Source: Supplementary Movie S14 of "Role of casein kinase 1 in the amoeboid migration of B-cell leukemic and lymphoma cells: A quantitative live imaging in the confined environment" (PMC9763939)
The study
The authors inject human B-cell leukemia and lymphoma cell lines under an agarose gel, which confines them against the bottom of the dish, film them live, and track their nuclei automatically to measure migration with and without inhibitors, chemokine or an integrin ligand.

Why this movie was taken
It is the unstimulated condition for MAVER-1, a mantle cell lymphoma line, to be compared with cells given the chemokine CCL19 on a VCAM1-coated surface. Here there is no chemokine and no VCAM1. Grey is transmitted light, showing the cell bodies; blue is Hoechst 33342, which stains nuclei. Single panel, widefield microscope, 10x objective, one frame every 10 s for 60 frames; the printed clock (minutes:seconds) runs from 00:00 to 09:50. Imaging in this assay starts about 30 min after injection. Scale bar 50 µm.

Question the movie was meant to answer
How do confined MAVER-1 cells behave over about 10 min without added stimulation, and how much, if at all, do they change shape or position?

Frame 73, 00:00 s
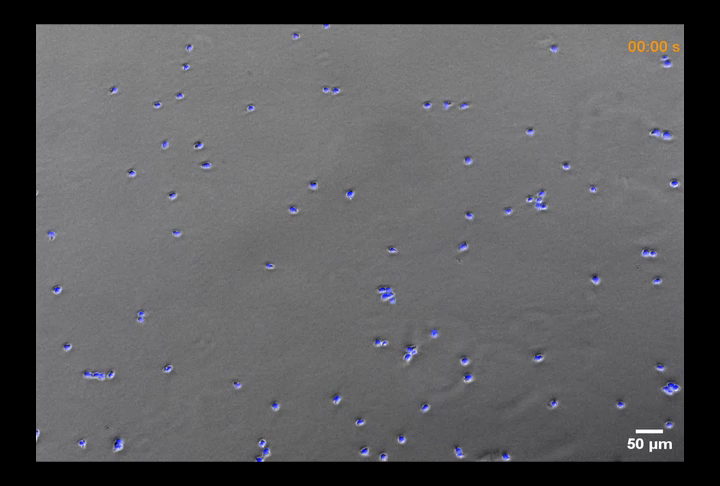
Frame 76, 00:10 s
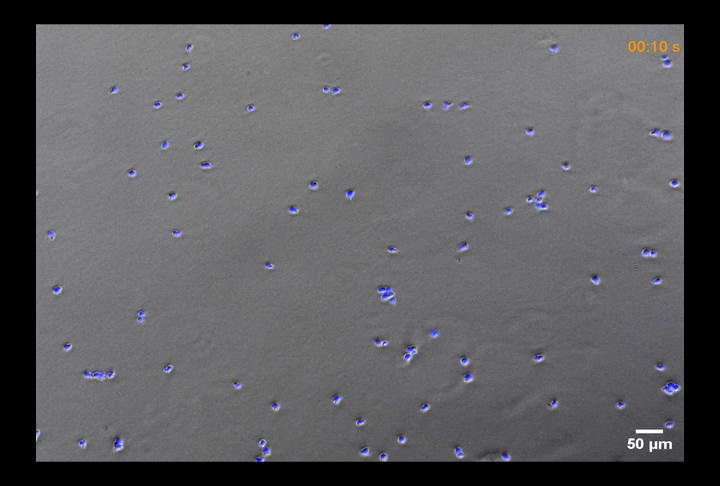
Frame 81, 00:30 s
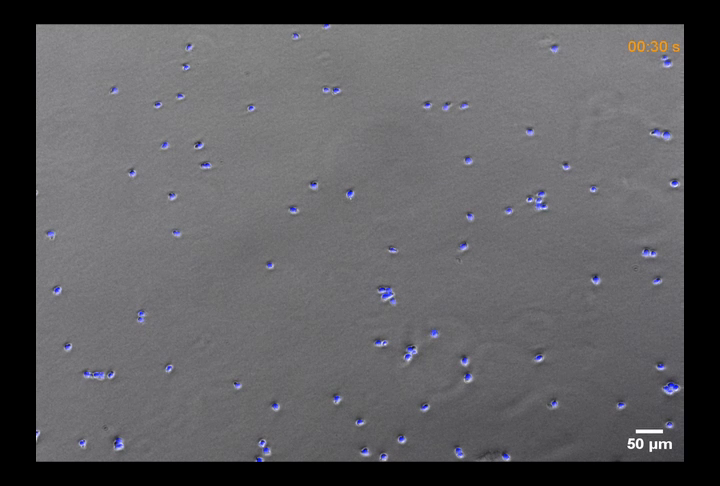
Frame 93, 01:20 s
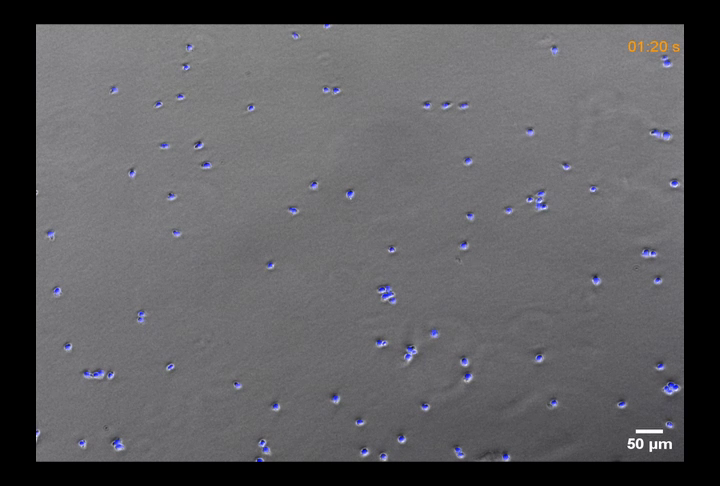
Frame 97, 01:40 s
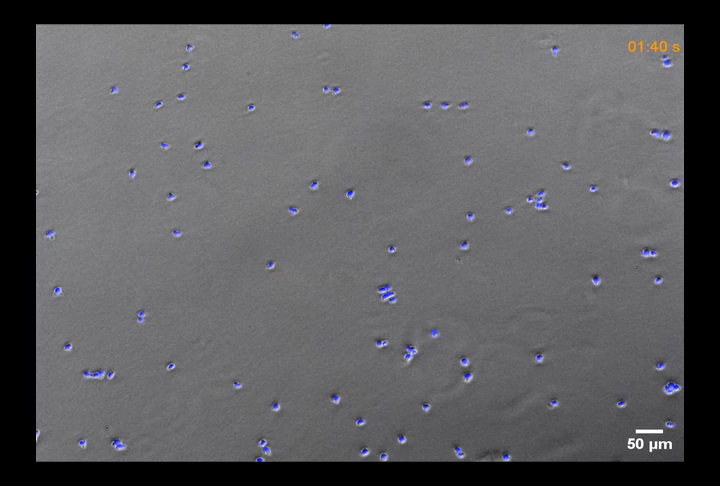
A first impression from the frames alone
A lone cell shuttles between two stationary neighbours, turning back near the same point without making visible contact. The tracking in the notes gives almost 9 µm toward the left neighbour by 05:20, more than 6 µm back by 07:40, then about 9 µm forward again by 09:50. Both flanking cells hold still, so drift cannot explain it. On the contact sheets the 05:20 and 09:50 positions look nearly the same, and a clear gap to the left neighbour remains. Motion along one line with similar turning points is not what a freely wandering cell would be expected to do. Possible causes are a thin tether, a groove or flattened track in the gel, alternating polarity, or chance. The shuttle is fairly certain and the cause is a guess.

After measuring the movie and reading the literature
One lymphoma cell rocks back and forth
One cell in a row of three moved about 8 µm toward its still neighbour, went back about 6 µm, and then came closer than before. This fits the in-place rocking the authors already describe for this cell line, with no sign of a track, tether or fixed turning point.

The claim that made this interesting fails: the cell does not turn back near one repeated point. It turned on the left only once, 26.9 µm from its neighbour's centre, and on its second run it came to 24.9 µm and had not turned when the movie stopped. The early path has a 4 µm sideways excursion, and about 30% of surrogate paths are as elongated. Nothing calls for a groove, tether or neighbour signal, though neither the gel nor the membrane was imaged.

The movement itself is real. Against the left neighbour the nucleus goes 8.1 µm left by 05:20, returns to within 1.8 µm of its start by 07:40, then goes left to about 10 µm. The neighbours' separation has SD 0.56 µm and drift is under 0.65 px. The body outline travels with the nucleus (r=0.89-0.97), and a gap always remains.

It is 1 of 78 tracked cells, and the most extreme. Shuffling its own steps gives three such legs in under 1% of paths, but the chance that any of 78 surrogate cells does so is 2-7% with a 5.5 µm cutoff taken from this cell, and 25-32% at 4 µm. Across the field, 7 of 78 cells make at least three legs over 3 µm where free wandering predicts 1.0-1.5, and 6 of 56 isolated cells where it predicts 0.65-1.0. Reversal therefore exceeds chance in this movie, mostly as small excursions; at 4 µm it is 2 cells against about 0.3.

I first read the stills as a cycle of stretching with a tail and rounding. Measured, the aspect ratio does not follow position (r=-0.05 to 0.16) and the body-nucleus offset relates only weakly to velocity. Alternating protrusion is thus the paper's explanation, not something shown in this cell.

The paper reports the behaviour for this line: MAVER-1 and MINO show 'highly dynamic protrusive activity, causing them to oscillate around the same spot', lengthening nuclear tracks. Its MINO movie is titled 'migratory oscillation'; there 2 of 6 nuclei show two opposite legs over 3 µm, none three. In stimulated MAVER-1, 4 of 171 make three legs of at least 5.5 µm amid more travel. Figure 2's low confinement ratio and flat MSD agree. Cells moving back and forth about a fixed centre are also known in 3D matrix (PMC9395190).

Verdict: a real but ordinary case of a reported behaviour, cause untested.

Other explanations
(1) Chance reversals of a persistent random walk, about 20%. For: steps are correlated for only about 20 s, ordinary path axis, family-wise 2-32% depending on cutoff. Against: population excess 7 of 78 vs 1.0-1.5; under 1% for this cell's own shuffled steps.
(2) Groove, tether or flattened gel track, about 3%. Gel height and membrane were not imaged, so it cannot be excluded. Against: 4 µm sideways first leg, ordinary anisotropy, nothing visible at 10x.
(3) Response to or repulsion by the left neighbour, about 2%. Against: turned at 26.9 µm, later came to 24.9 µm. A single reversal cannot test it.
(4) Drift, registration or nuclear rotation, under 1%: neighbours hold to SD 0.56 µm and the outline moves with the nucleus.

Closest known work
PMC9763939 (source, opened): same line and assay, oscillation around one spot attributed to protrusive activity. Left over: only the count of reversing cells in Movie S14 and this cell's trace.
PMC9395190 (opened): in 3D cell-derived matrix some cells 'moved back and forth along a constant central position', contraction cycles about 6-8 min. Same kind of behaviour; other cell type and matrix.
PMC2276041 (opened): T cells in collagen, 'oscillating random migration' without apparent rhythmicity; 3D and truly migrating.
PMC10014943 (abstract from search only): Rac/Rho/paxillin oscillation model for mesenchymal cells.

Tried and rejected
Drift, splicing and tracking error as causes. A special line of motion. Overlapping left turning points. My own first reading of an elongation-rounding cycle, withdrawn after a check. First Video6 run in a check used the wrong scale (1.85 instead of about 0.48 µm/px); a check replaces it. Surrogates remove long-range confinement, so they test free wandering only. Some of the 78 cells touch neighbours; restricting to 56 isolated cells keeps the excess.

